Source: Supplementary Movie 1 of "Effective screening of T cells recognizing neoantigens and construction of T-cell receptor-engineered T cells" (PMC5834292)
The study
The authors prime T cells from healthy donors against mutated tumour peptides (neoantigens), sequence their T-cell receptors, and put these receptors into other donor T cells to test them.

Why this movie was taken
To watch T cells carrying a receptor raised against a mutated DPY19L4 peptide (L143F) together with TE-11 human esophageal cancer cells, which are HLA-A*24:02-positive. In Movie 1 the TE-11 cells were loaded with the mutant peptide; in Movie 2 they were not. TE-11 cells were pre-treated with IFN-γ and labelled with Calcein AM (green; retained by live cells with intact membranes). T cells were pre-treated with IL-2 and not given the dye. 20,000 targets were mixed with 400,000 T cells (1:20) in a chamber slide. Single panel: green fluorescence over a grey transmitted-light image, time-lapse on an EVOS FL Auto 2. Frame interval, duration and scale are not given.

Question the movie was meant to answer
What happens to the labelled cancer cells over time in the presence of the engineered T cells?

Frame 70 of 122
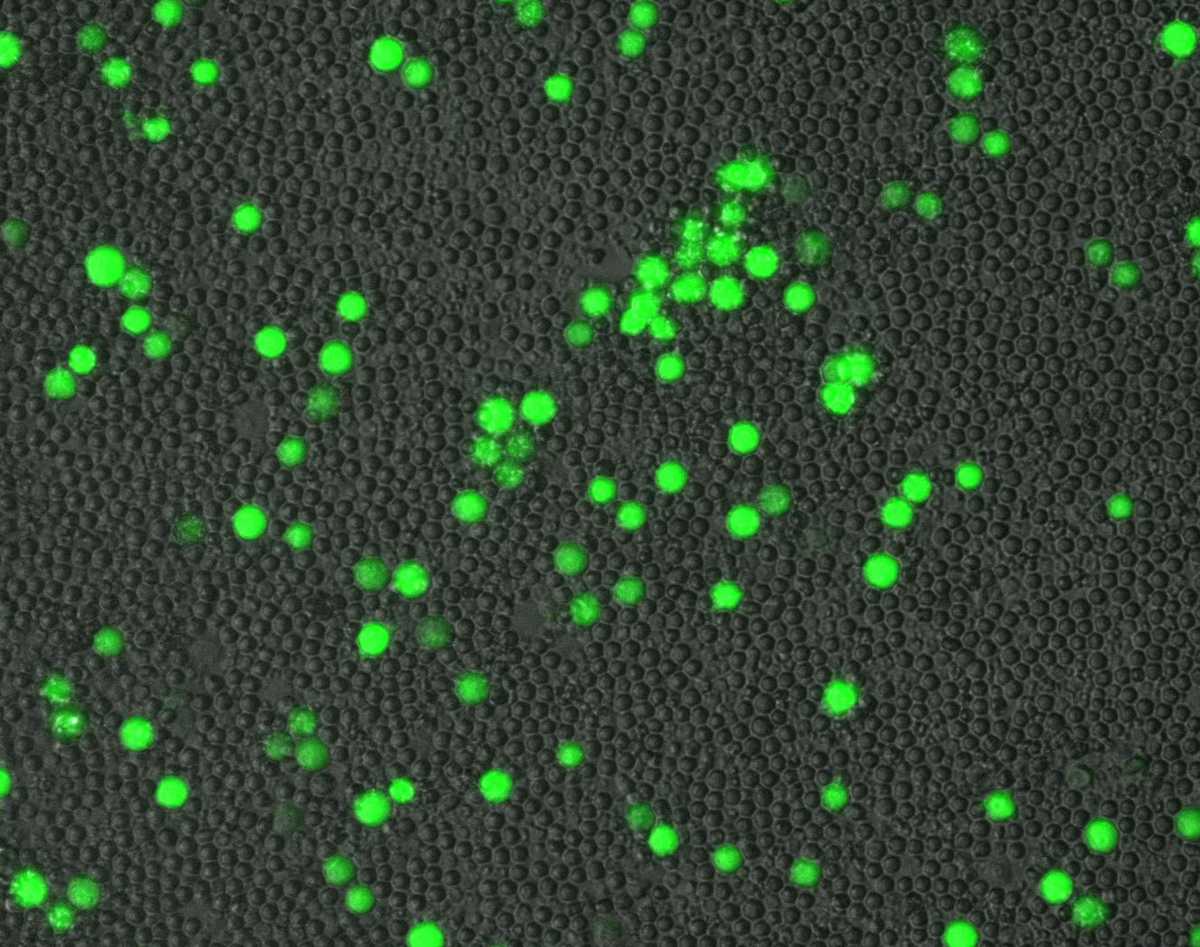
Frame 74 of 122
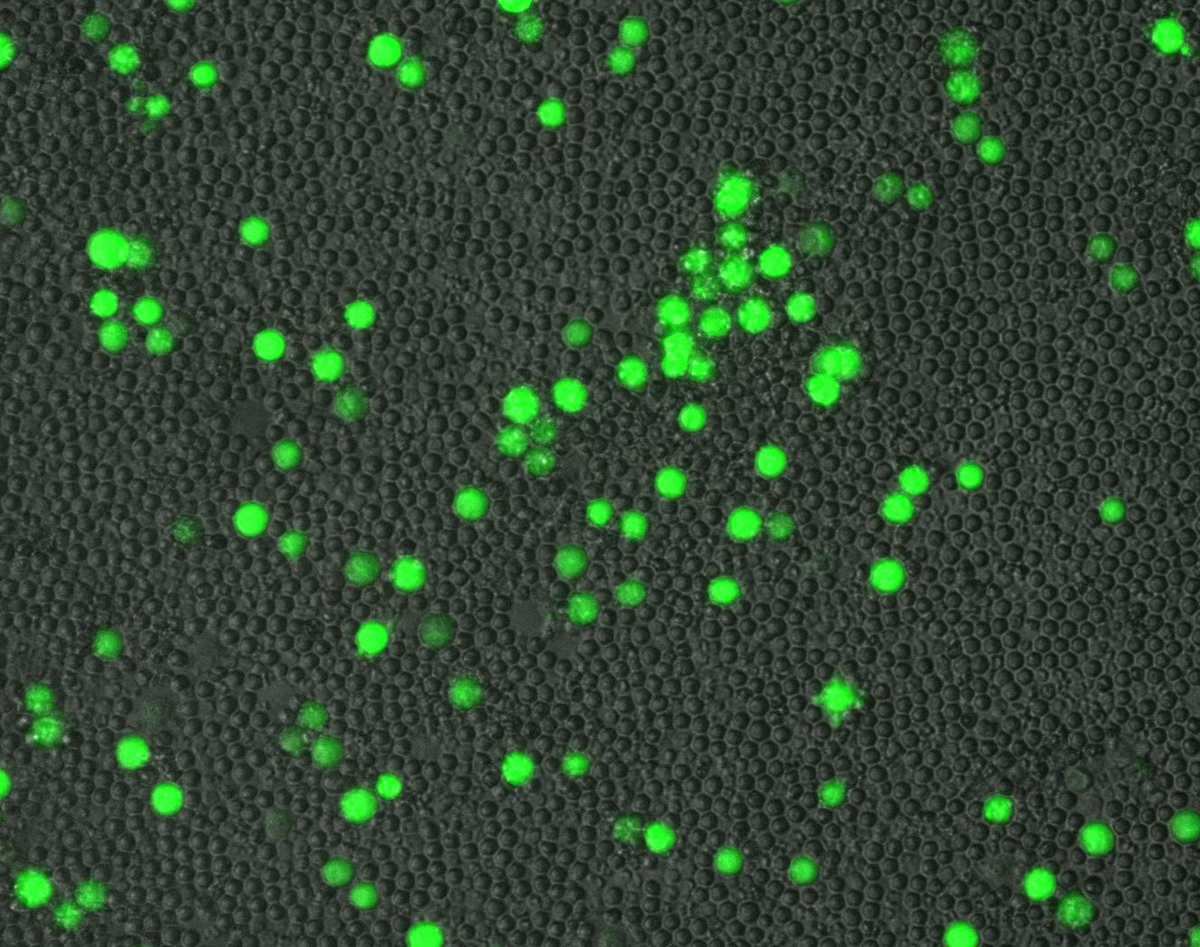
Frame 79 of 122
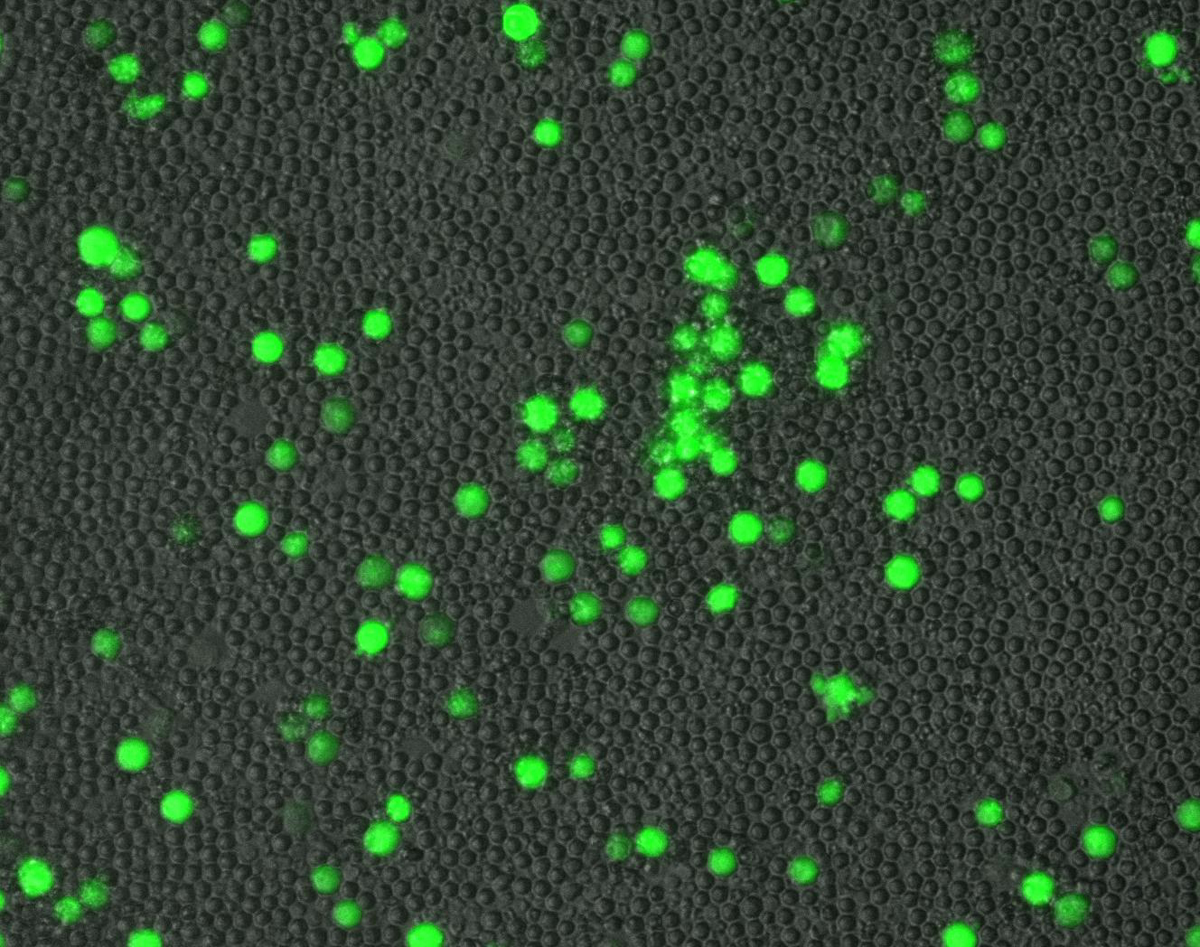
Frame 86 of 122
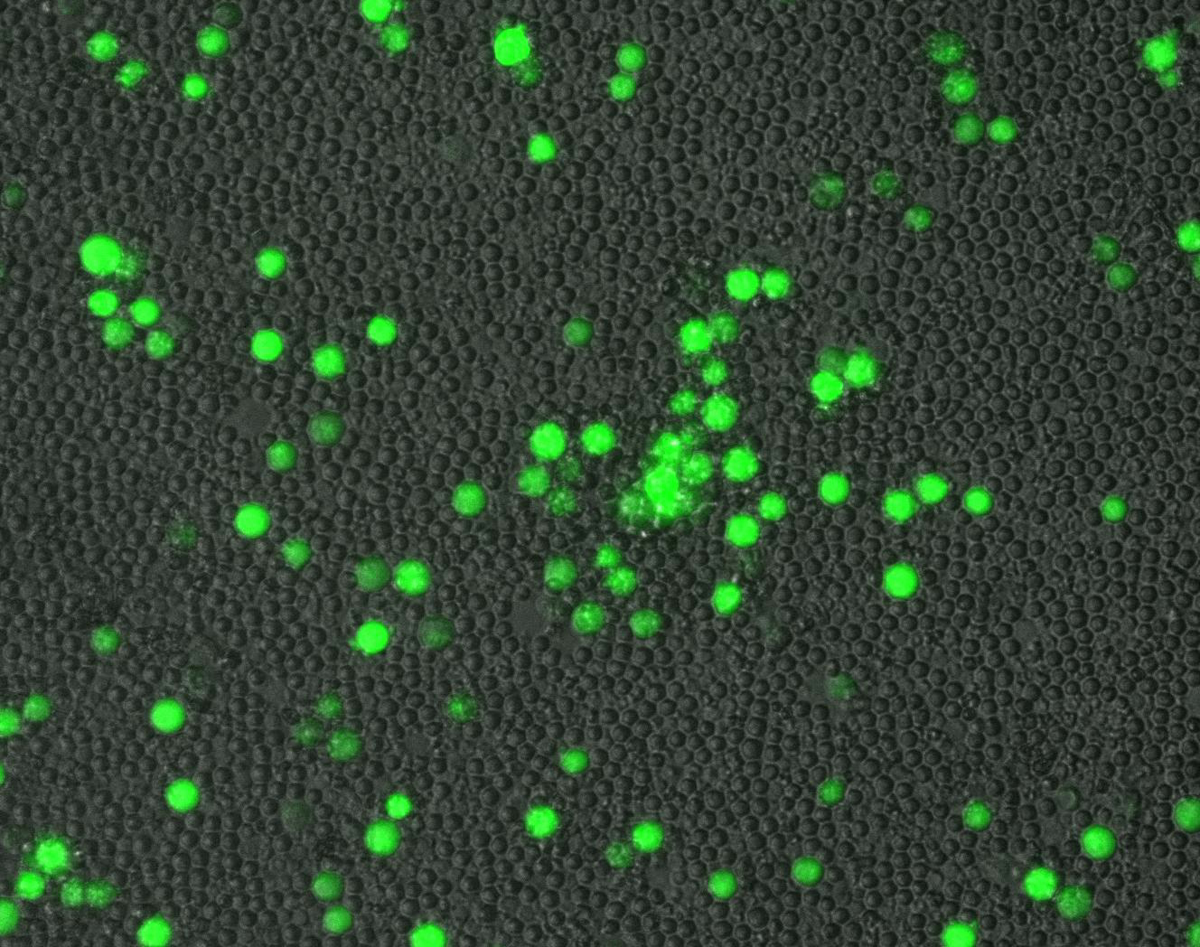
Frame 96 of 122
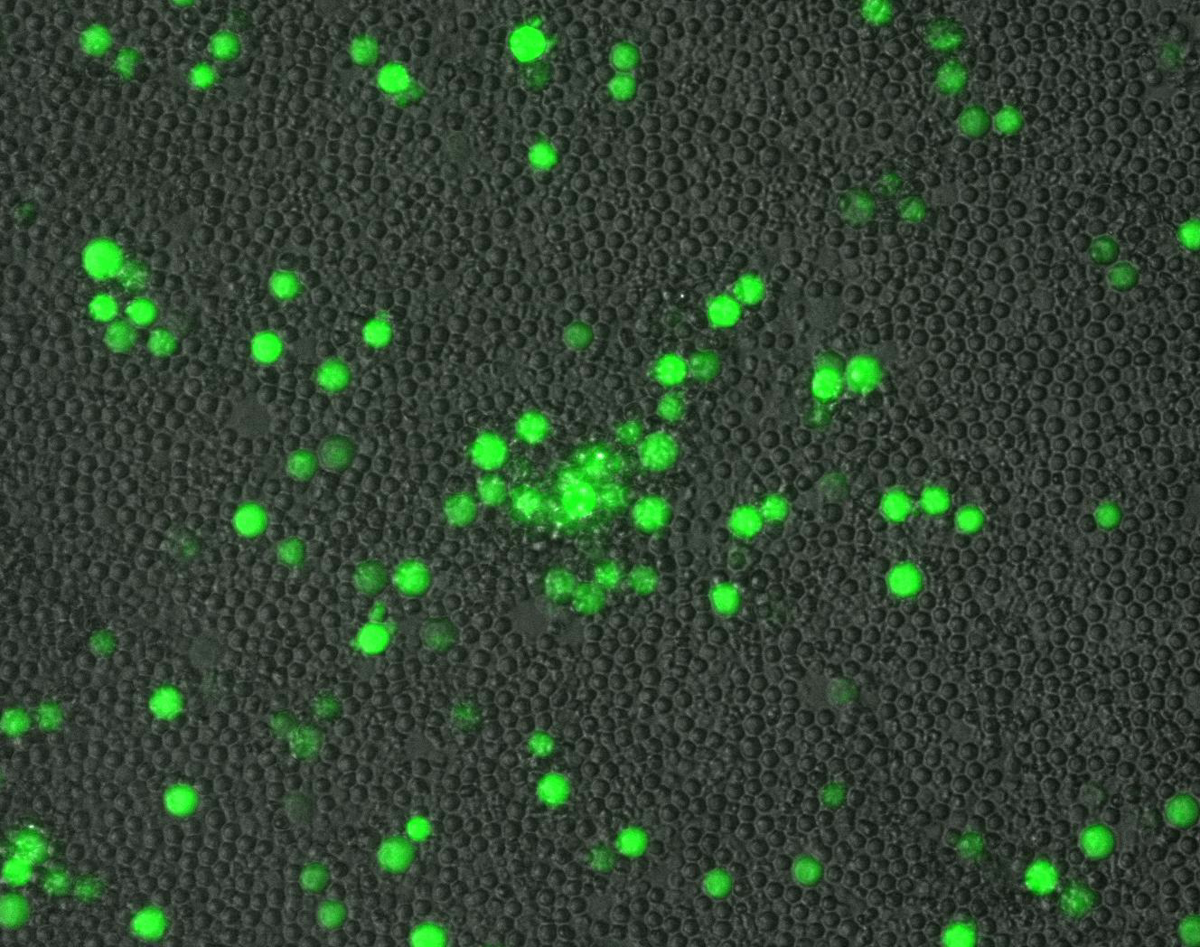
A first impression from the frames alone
The raft core loops out and comes back instead of being hauled one way. Seen: between about frames 79 and 97 the core moves away from its end pair and sideways. It pauses until about 104, then travels back toward the pair, so by 122 it lies close to where it was near frame 79. The pair moves much less, and a small group of bright targets beyond the raft hardly moves at all. The band first swings from horizontal to vertical, then tilts one way and back, like a pendulum about the pair. Inference: simple contraction or constant traction predicts shortening or steady travel, not reversal. Possible causes are elastic recoil of a linked T-cell sheet, a switch between competing pulling centres, or a swirling flow in the packed layer. The notes describe each phase but not the loop as a whole.

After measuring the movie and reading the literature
Tumour-cell raft reverses abruptly, then loops back
In one clump of tumour cells inside a packed layer of T cells, motion in one direction reversed within a single frame across several neighbouring cells, stalled, and then resumed on a new heading, so that one cell followed throughout traced a loop.

The finding says that the core of a raft of labelled TE-11 cells swings out and returns. This rests on one raft in one of two movies, and the tests that would settle its cause (cutting the raft, blocking myosin or LFA-1) cannot be run here. The one link test possible, a search for a torn attachment at the turning point, found none.

The loop itself is real. One intact target beside the core, followed in all frames from 76 to 122, went 178 px out by frame 93 and ended 26 px from its frame-79 position, enclosing a wide loop. The core follows a similar course but ends 67-75 px away. Stage drift is excluded, and steady targets hardly moved.

Two parts of the description fail. The end pair is not one landmark: the end cell at 70-79 differs from the pair seen by 86, and that pair drifts 111 px. Seen from it, the core crosses from lower left to lower right and does not return. The turn is also abrupt. Between frames 93 and 94 nine detections reverse together, against at most four in any other event of either movie; some may be duplicates. The steps grow from about 11 px at the pair to 21-30 px around the core. Nearby T cells reverse in the same frame and distant ones do not. The displacement then fades over about four frames.

This resembles a stretched network losing a hold, but recoil is inferred. Against it, only the vertical motion reversed; the leftward drift went on until about frame 102. A few nearby detections stepped the other way. After a stall near 100-105 the raft moves again, steadily, on a new heading. That needs fresh traction, or a switch between pulling centres, which remains the main rival. The second run starts before a linking target breaks up, so its death is not shown to be the trigger. A passive swirl is less likely: T cells 120-180 px away move at 6-7% of the raft's speed, although the nearest ring has few measurements and velocimetry was checked only for rigid shifts.

Loss of targets suggests that this is the movie without peptide, so added peptide is probably not needed for rafting.

The paper discusses only killing. The nearest opened paper describes swirls in elastic epithelial sheets; T-cell swarming and adhesion-dependent clustering are also known. What is left as new is one abrupt reversal in one raft.

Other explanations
1) Switch between active pulling centres, no stored elasticity. For: later heading is new and ends near the pair; horizontal motion continued through the reversal; the core bridges toward a left group about 97-101. Against: that group moved away leftward in the same period (x 594 f86 to 478 f100); a one-frame reversal with decay is not specifically predicted, though a sudden active contraction could give it. About 30%.
2) Passive swirl of the T-cell layer. For: T-cell and D velocities correlate (r 0.66-0.85 within 70 px) and curl near the core is strong at 104-113. Against: T-cell speed is only 0.34-0.40 of the raft's within 70 px (but just 1.4-2.4 windows per frame), 0.21-0.26 at 70-120 px, 0.06-0.07 at 120-180 px. Velocimetry recovered 212 of 212 synthetic rigid shifts, but rotation and tearing were not simulated, so the slope may be underestimated. About 10%.
3) Local disturbance of unknown kind (for example an unseen bubble or debris). Not excluded; about 7%.
4) Stage drift, dropped or shuffled frames. Against: <0.5 px registration, steady cells 0-3 px, no jump in frame difference at 93-94; one near-duplicate pair, 61/62, precedes the event. About 3%.
5) Different targets early and late: excluded for D, open for core members. 
6) Pendulum about a fixed pair: rejected.

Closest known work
Nearest opened: PMC7075903 (passages): dense active matter; cell motility plus sheet elasticity gives swirl-like motion in epithelial monolayers. Same: motion coupled elastically in a packed layer. Differs: epithelium, no target cells, no snap. What is left as new: an abrupt reversal of a raft of tumour targets within a T-cell layer, one case.
PMC7669268 (opened passages): cytotoxic T cells swarm to cognate tumour masses. Same: collective T-cell behaviour at tumour cells. Differs: recruitment by chemokine, not displacement of targets.
PMC6143661 (opened passages): LFA-1/ICAM-1 dependent CD8 T-cell aggregation. Same: possible glue. Differs: no target motion or mechanics.
Not opened, abstract only: PMC5382290 (border-cell clusters that run or rotate); PMC8880789 (LFA-1/ICAM-1 forces).
Nine searches found no report of recoil of a T-cell/target raft; the search covers titles and abstracts only.

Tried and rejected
Automatic linking as a rarity test: D split into 7-10 fragments. Virtual tracers in the velocimetry field: too coarse, 38-67 px excursions near the raft against 178 px for D. Velocimetry on the other movie was not completed. T-cell-free gap ahead vs behind the core: trailing excess at 113-122 (0.038 vs 0.003) and 84-90 (0.029 vs 0.012), but not at 90-97 (0.038 vs 0.049) and negligible at 104-113 (0.009 vs 0.007); inconclusive. Late tracks of lower and left groups: coincide by 116, not used. Mutual attraction with the left group: not supported. Death of linking targets as trigger of the second run: timing does not support E as the trigger.

